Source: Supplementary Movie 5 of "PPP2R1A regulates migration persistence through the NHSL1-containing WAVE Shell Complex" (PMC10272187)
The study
The authors look for proteins that control how long a migrating cell keeps its direction. They work on the pathway in which RAC1, WAVE and Arp2/3 generate the branched actin that pushes out lamellipodia. Two proteins they examine are PPP2R1A, a scaffold subunit of the PP2A phosphatase, and NHSL1, a Nance-Horan Syndrome family protein. They use proteomics, gene depletion, cell tracking and live imaging.

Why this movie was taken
To follow the two proteins together in living cells. B16-F1 cells were chosen because they develop prominent lamellipodia. They were transiently transfected with GFP-NHSL1 and mScarlet-PPP2R1A and filmed about 2 days later by laser scanning confocal microscopy (63x oil objective). No drug or depletion is mentioned. Left panel: GFP-NHSL1 in grey. Middle: mScarlet-PPP2R1A in grey. Right: merge, NHSL1 green and PPP2R1A magenta; overlap looks white. One image every 10 s; the printed clock runs from 0 to 600 s. Scale bar 10 µm.

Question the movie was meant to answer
Where in the cell is each protein found over time, and do their distributions overlap?

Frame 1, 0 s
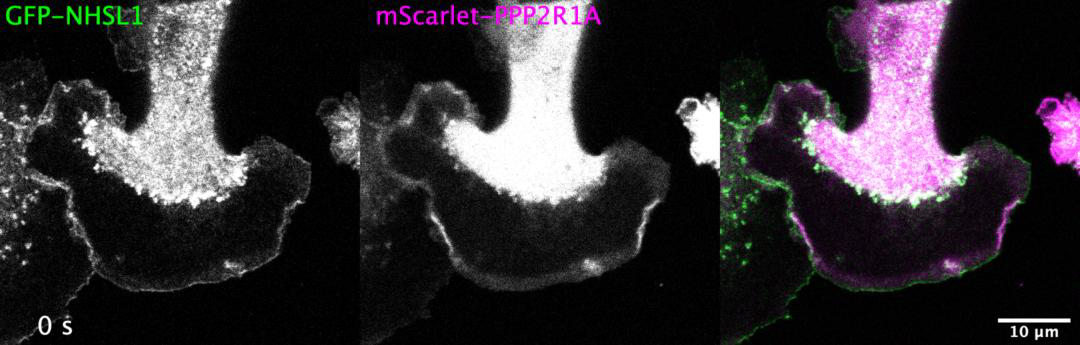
This B16-F1 melanoma cell is polarised for crawling: a broad, thin lamellipodium fans out ahead of a thicker, cytoplasm-rich body. Such a sheet normally advances because RAC1 activates WAVE at the membrane, WAVE switches on Arp2/3, and the growing branched actin pushes the edge outward while the network flows rearward. Actin and WAVE are unlabelled here, so the movie asks only where NHSL1 and PPP2R1A sit relative to that protruding edge, and whether they stay together as it moves.

At the start, NHSL1 already traces the lamellipodial rim as a thin line, as expected for a protein held at the membrane where WAVE acts. PPP2R1A also reaches the rim, most strongly along the two flanks, but forms a softer, wider band at the front, where NHSL1 lies slightly outside it. Both concentrate in a small patch near the front, probably a ruffle. Most PPP2R1A fills the cell body, fitting a largely cytosolic phosphatase scaffold; overlap there partly reflects cell thickness and near-saturated signal, so the thin edge is the better test. NHSL1 also forms puncta where the body meets the lamellipodium, possibly vesicles, and in the neighbouring cell, where PPP2R1A is faint. One frame cannot show whether the edge is advancing.

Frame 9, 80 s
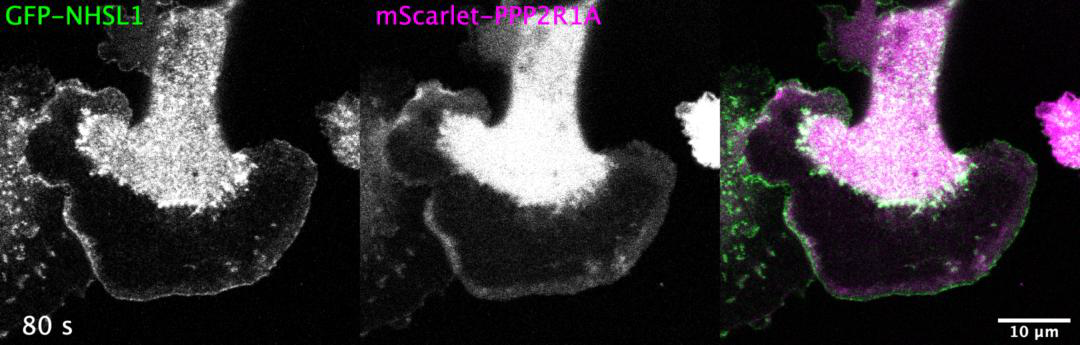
The lamellipodium is protruding, and on the free flank it does so by growing fresh membrane past an old edge. The front gains roughly 1.5 µm in 80 s. The flank beside the early ruffle starts concave and edged by the bright PPP2R1A line. From 10-30 s a new strip rimmed by NHSL1 extends outside that line, and by 80 s the flank has filled out by about 2 µm into a smooth arc. The old line, now inside the cell, shortens toward the front corner, remains there as a spot until about 60 s and fades by 70-80 s. This fits an upfolded edge with new lamellipodium, probably Arp2/3-driven, growing from beneath it. Fold thickness alone would raise a cytosolic PPP2R1A signal, although local recruitment is possible.

The flank touching the neighbour differs: PPP2R1A dips near 40 s but is clearly bright again by 80 s, alongside strong NHSL1. Overlapping membranes of the two cells may contribute there. On the side lobe, PPP2R1A brightens along the rim from about 40 s as the edge notches and draws in slightly, then becomes patchy.

The early patch stretches and breaks into puncta containing both proteins behind the advancing edge, consistent with a collapsing ruffle.

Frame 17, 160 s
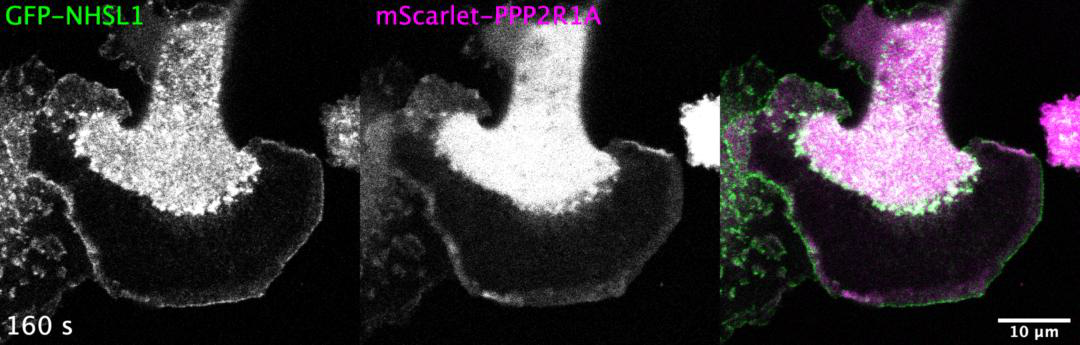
The cell keeps crawling, but parts of its edge now stall. The middle of the front and most of the free flank each gain about 1-1.5 µm, and the body edge follows by a similar amount, so the sheet is carried forward with the body rather than simply widening. NHSL1 stays as a thin, nearly continuous rim, consistent with a protein held at the membrane as actin is replaced behind it.

PPP2R1A brightens where the edge fails. Beside the neighbouring cell it lines the contact flank down to the front corner at about 120 s. The adjoining front then stops and slips back by roughly 0.5-1 µm as PPP2R1A brightens along it at 140-160 s, and an NHSL1 edge begins to appear outside the line at the corner. The rear corner of the free flank, still extending until about 130 s, draws in by roughly 2 µm and straightens by 150-160 s, carrying both proteins. Folding of the retreating edge is the simplest explanation; recruitment to retracting membrane remains possible.

The side lobe loses its crisp rim and becomes patchy with puncta, probably as protrusion there fails. The old ruffle's puncta disappear, while NHSL1 along the body's front resolves into larger clumps, some also containing PPP2R1A.

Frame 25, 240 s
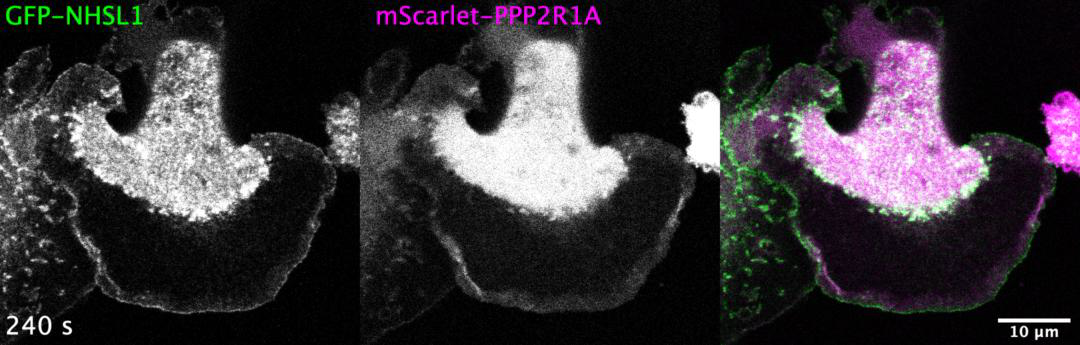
The cell is translocating as a whole: its rear now follows the protruding front. The back of the cell body draws forward by about 2.5 µm, while the lamellipodium gains roughly 1 µm at mid-front and 1-1.5 µm along the lower free flank. Rear contraction by myosin and loss of adhesion probably drive this, though neither is labelled.

At the free flank's rear corner, the straight stretch carrying both proteins becomes a short inner streak by 190-200 s and then disappears, as a new, rounded edge lined by NHSL1 extends beyond it. That favours a folded-back ruffle at this site. The front beside the neighbour behaves similarly: its bright PPP2R1A line lies inside a small NHSL1-rimmed bulge by about 200 s, and this part makes almost no net advance. Part of the upper free flank also stalls, drawing back by about 1 µm near 220-230 s as PPP2R1A sharpens just inside NHSL1. Edge failure and PPP2R1A enrichment thus coincide at three sites, but recruitment and thickening remain inseparable.

The neighbouring cell also spreads forward beside the contact, with NHSL1 faintly outlining its edge.

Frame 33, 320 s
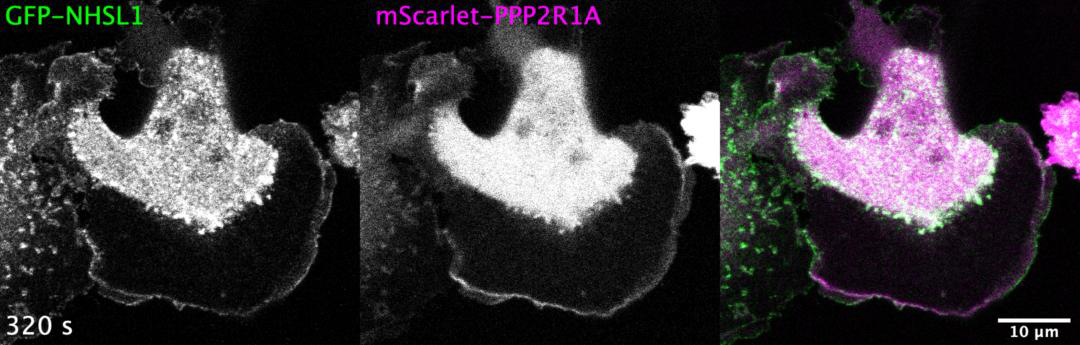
The cell keeps translocating while its front fails in places and restarts in others. Lower along the free flank the lamellipodium gains roughly 1-1.5 µm, but from about 300 s the front toward the neighbour flattens and draws back by 1-1.5 µm. The body still advances 1-2 µm, rear included, and its leading margin becomes pointed and rimmed with NHSL1 clumps, so the sheet ahead of it shortens.

Along the stalling front, PPP2R1A condenses from a diffuse band into a sharp line by 290 s, coinciding with NHSL1. From about 300 s a thin NHSL1 edge bulges beyond the line near the front corner, leaving PPP2R1A behind. The upper free flank, where it touches the rounded neighbour, completes the same sequence sooner: its edge sharpens in both proteins by 280-290 s, and by 310-320 s a fresh strip 1-2 µm wide, rimmed by NHSL1, lies outside the old line. As at the rear corner earlier, this fits an edge that folds back and then protrudes again, perhaps through renewed Arp2/3 activity. NHSL1 is bright in the old lines too, however, so local recruitment of both proteins remains possible.

The side lobe shrinks into a rounder remnant, with its rim briefly bright in both proteins near 310 s, consistent with retraction.

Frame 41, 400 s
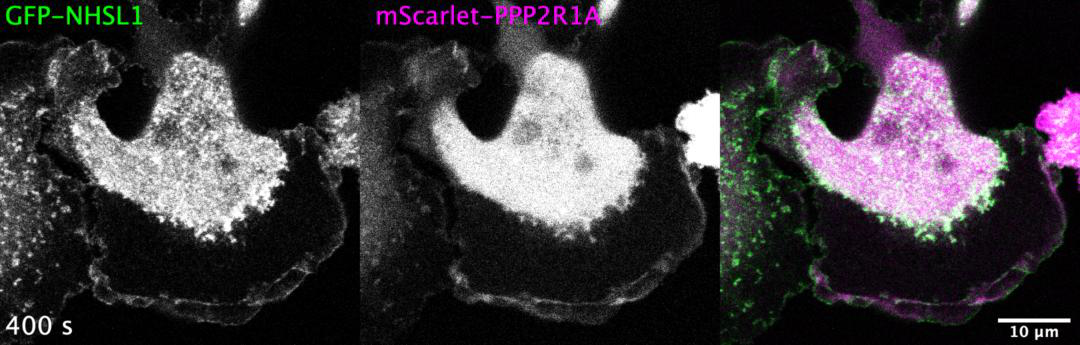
The stalled front starts protruding again, so the earlier pause was a brief interruption, not a collapse. By 340 s the sharp line of both proteins spans the whole front and the lower free flank, which itself draws back by about 1 µm until 360 s. NHSL1-rimmed bulges push past this line, first at the front corner by 340 s, then along the front by 360 s, and merge by 390-400 s into a continuous strip about 2 µm wide. Farther up the free flank the edge never folds and gains more than 2 µm. The old line is left inside the new margin, thins and slips slightly inward. This supports an upfolded edge with fresh lamellipodium, probably Arp2/3-driven, growing out from beneath it.

Beside the rounded neighbour the sequence repeats: a PPP2R1A line becomes an inner streak by 390 s as NHSL1 outlines membrane outside it, and fades by 400 s. NHSL1 marks both old and new edges. PPP2R1A also re-forms a band just inside the new NHSL1 rim, by 380-400 s nearly as bright as the old line at mid-front. Thickness could explain its lines, though recruitment is not excluded.

The body advances about 1 µm, its pointed margin broadens with NHSL1 clumps, and a narrow gap opens between body and spreading neighbour.

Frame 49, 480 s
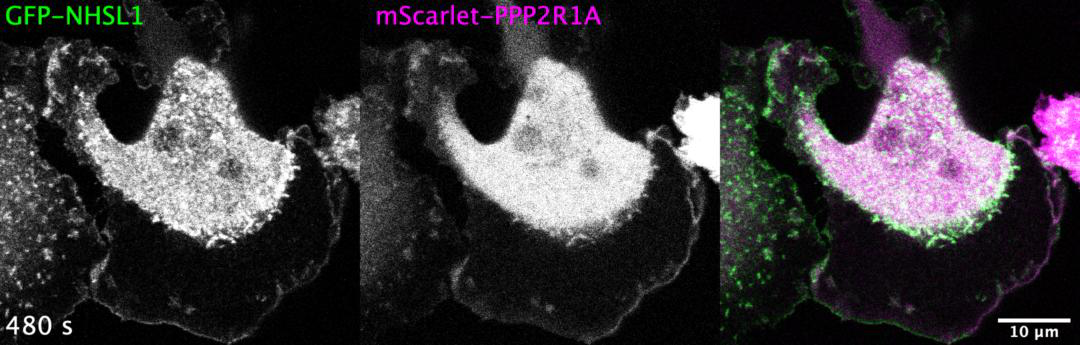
The lamellipodium goes through another fold-and-protrude cycle, out of step around its rim. The old line left behind by the restarted front breaks into puncta carrying both proteins and mostly disappears by 480 s, while the NHSL1-lined front pushes out about 2 µm. The lower free flank first advances about 2 µm, then from about 450 s draws in by 1-1.5 µm, so the smooth arc becomes lobed and PPP2R1A sharpens into a thin line there by 480 s.

On the upper free flank the cycle runs earlier. As that edge stops and slips back, PPP2R1A sharpens into a line from 400-420 s, and an NHSL1-rimmed loop outside it, small at 420 s, lengthens down the flank by 440-480 s. The rear corner follows, with a line by 430-440 s and a loop beyond it at 480 s. At the corner beside the neighbour, both proteins brighten into a streak around 440 s and the corner later extends. NHSL1 again marks both edges. This recurrence favours folding or thickening as a source of PPP2R1A lines, though recruitment remains possible.

The body moves forward about 1 µm, and its jagged margin smooths into a rounder front fringed by NHSL1 clumps. The gap between the body and the neighbouring cell widens, suggesting that they are separating there.

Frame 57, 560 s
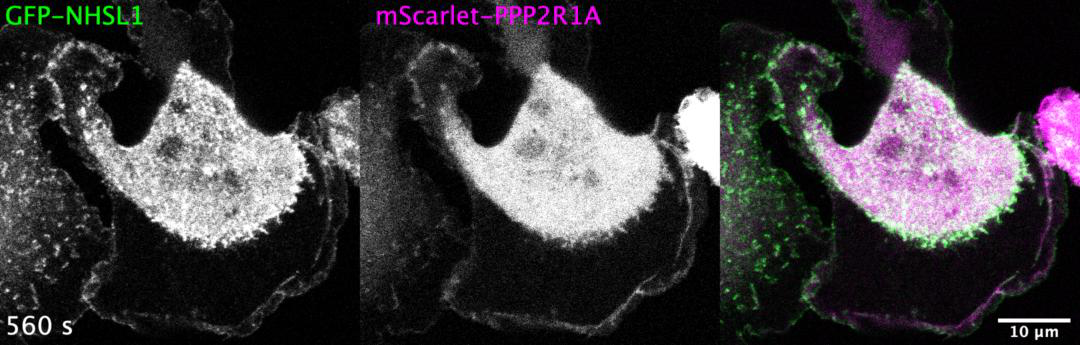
The protruding front itself now fails, and the fold-and-protrude cycle spreads along most of the free edge. From about 490 s the pointed tip of the front stops, flattens and draws back by 1.5-2 µm until about 545 s. PPP2R1A sharpens with NHSL1 into a line that runs from the lower free flank, where it is already sharp at 490 s, across the whole front by 540 s. New protrusion starts on the flank: lobes rimmed by NHSL1 push past the line from about 510 s and enlarge until 560 s, when a fresh edge also begins to appear outside the front's line near the neighbour. Higher on the flank, the earlier loops give way to another inner line carrying both proteins, with a new NHSL1 edge 1-2 µm outside it by 560 s. Within the new lobes PPP2R1A is mostly weaker than in the lines, which again fits folded, thicker membrane better than stable edge enrichment, without excluding recruitment.

The front corner beside the neighbour extends 1-2 µm and stays bright in both proteins. The body follows by about 1 µm and its rear narrows to a point, probably through continued contraction. The side lobe persists as a rounded extension with a clearer rim of both proteins, so its earlier shrinkage was not a final retraction.

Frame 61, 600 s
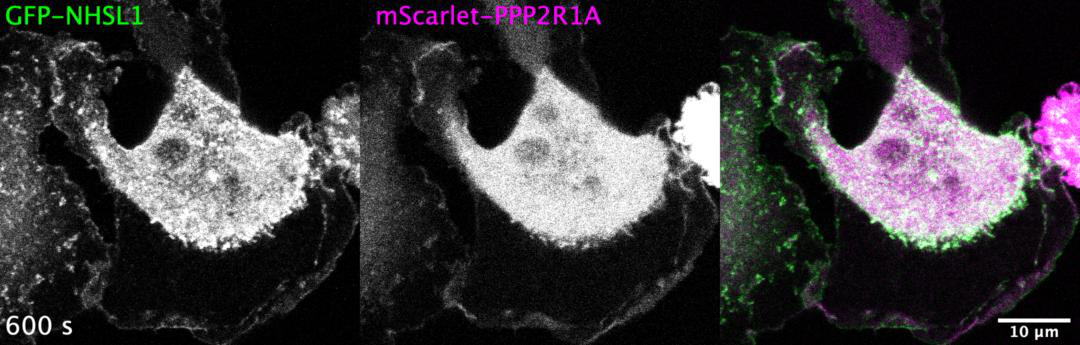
The free flank and the front both complete another fold-and-protrude cycle. On the upper flank the NHSL1-lined edge gains about 1 µm while the old line slips inward by just under 1 µm, so the new strip roughly doubles to about 4 µm. The abandoned line thins and beads by 590-600 s, retaining faint NHSL1 and some PPP2R1A, as expected for a fold flattening or breaking up. On the lower flank the edge gains about 2 µm, and the sharp line gives way to a broader, diffuse PPP2R1A band behind NHSL1. At the front a new NHSL1 edge lies about 1 µm beyond the old line by 590-600 s, and that line breaks into patches. New strips are therefore not always poor in PPP2R1A.

Where this flank meets the rounded, blebbing neighbour, the membrane loops by 570-580 s, then curls at 600 s, with both proteins along the fold, perhaps because contact obstructs spreading. The side lobe's rim becomes patchy again, while the body barely advances.

The movie therefore supports partial, changing overlap: NHSL1 follows the edge, and PPP2R1A joins it mainly in lines formed where the edge stalls or draws back. Without a volume marker, recruitment and thickening cannot be separated.

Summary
This B16-F1 cell crawls by pushing out a thin lamellipodium and bringing its thick body along behind. Protrusion is probably driven by RAC1, WAVE and Arp2/3, and rear retraction by myosin, but none of these is labelled. The front advances about 1 µm per minute at first, the body follows, and its broad rear tapers to a point by about 560-600 s.

Protrusion is interrupted from the start. At 10-80 s a fresh strip grows past the old edge of the free flank. Parts of the front beside the neighbour, the rear corner and the upper flank then fail and restart between 120 and 320 s. Most of the front draws back at 300-340 s, regrows by 400 s, and fails again at 490-545 s before regrowing. Each time an inner line is left that beads or fades. This fits edges folding upward while new lamellipodium grows from beneath.

NHSL1 lines the protruding rim throughout, along with some abandoned edges. PPP2R1A mostly fills the body, forms a weaker band just behind the rim, and sharpens into lines where the edge stalls or draws back.

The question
The movie answers the question partly. It locates both proteins clearly: NHSL1 forms a thin rim at the lamellipodial edge plus puncta and clumps at the body's front, while PPP2R1A is largely cytoplasmic with a variable edge pool. They overlap along the flanks at 0 s, for much of the early movie where the cell touches its neighbour, and on the sharp lines that form later. They separate partly on smoothly advancing edges, where NHSL1 is outermost and PPP2R1A lies just behind it. Overlap is therefore real but changing, and it does not show binding. Earlier work found that NHSL1's edge signal in B16-F1 cells survives subtraction of a cytosolic marker [PMC8478917]. No such control is present here for PPP2R1A, so local thickening could explain much of its enrichment.

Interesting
First, PPP2R1A brightness follows edge behaviour. Around the free front it is about 1.5 times brighter at retracting than at advancing edges, while NHSL1 is dimmer there. Where PPP2R1A is brightest, the edge is stalled or retracting in about 58% of cases, against 23% elsewhere. Fresh protrusion often follows outside these lines. PPP2R1A could act in stopping or restarting the edge, or simply fill a fold. The association is fairly certain in this one cell, its cause is not. A cytosolic volume marker and membrane dye, then PPP2R1A depletion with timing of restarts, would test this. Overexpressed NHSL1 shortens uninterrupted lamellipodia [PMC8478917], so the tagged protein may itself contribute to the interruptions.

Second, NHSL1 clumps persist where the body meets the lamellipodium, often with less PPP2R1A, and form a fringe by 480-600 s. They could be vesicles, where NHSL1 is also known to occur [PMC8478917], adhesions or small dorsal ruffles. Their presence is clear, their identity unknown. Endosomal, paxillin and actin markers, with z-stacks, would distinguish these.

Third, rounded regions poor in both proteins are visible in the rear of the body by 80 s, another appears nearer the front by about 240 s, and three are prominent by 600 s. They could be vacuoles or macropinosomes, or existing organelles revealed as the body's near-saturated signal dims. My confidence is low. Dextran uptake with nuclear and lysosomal markers in z-stacks would help.

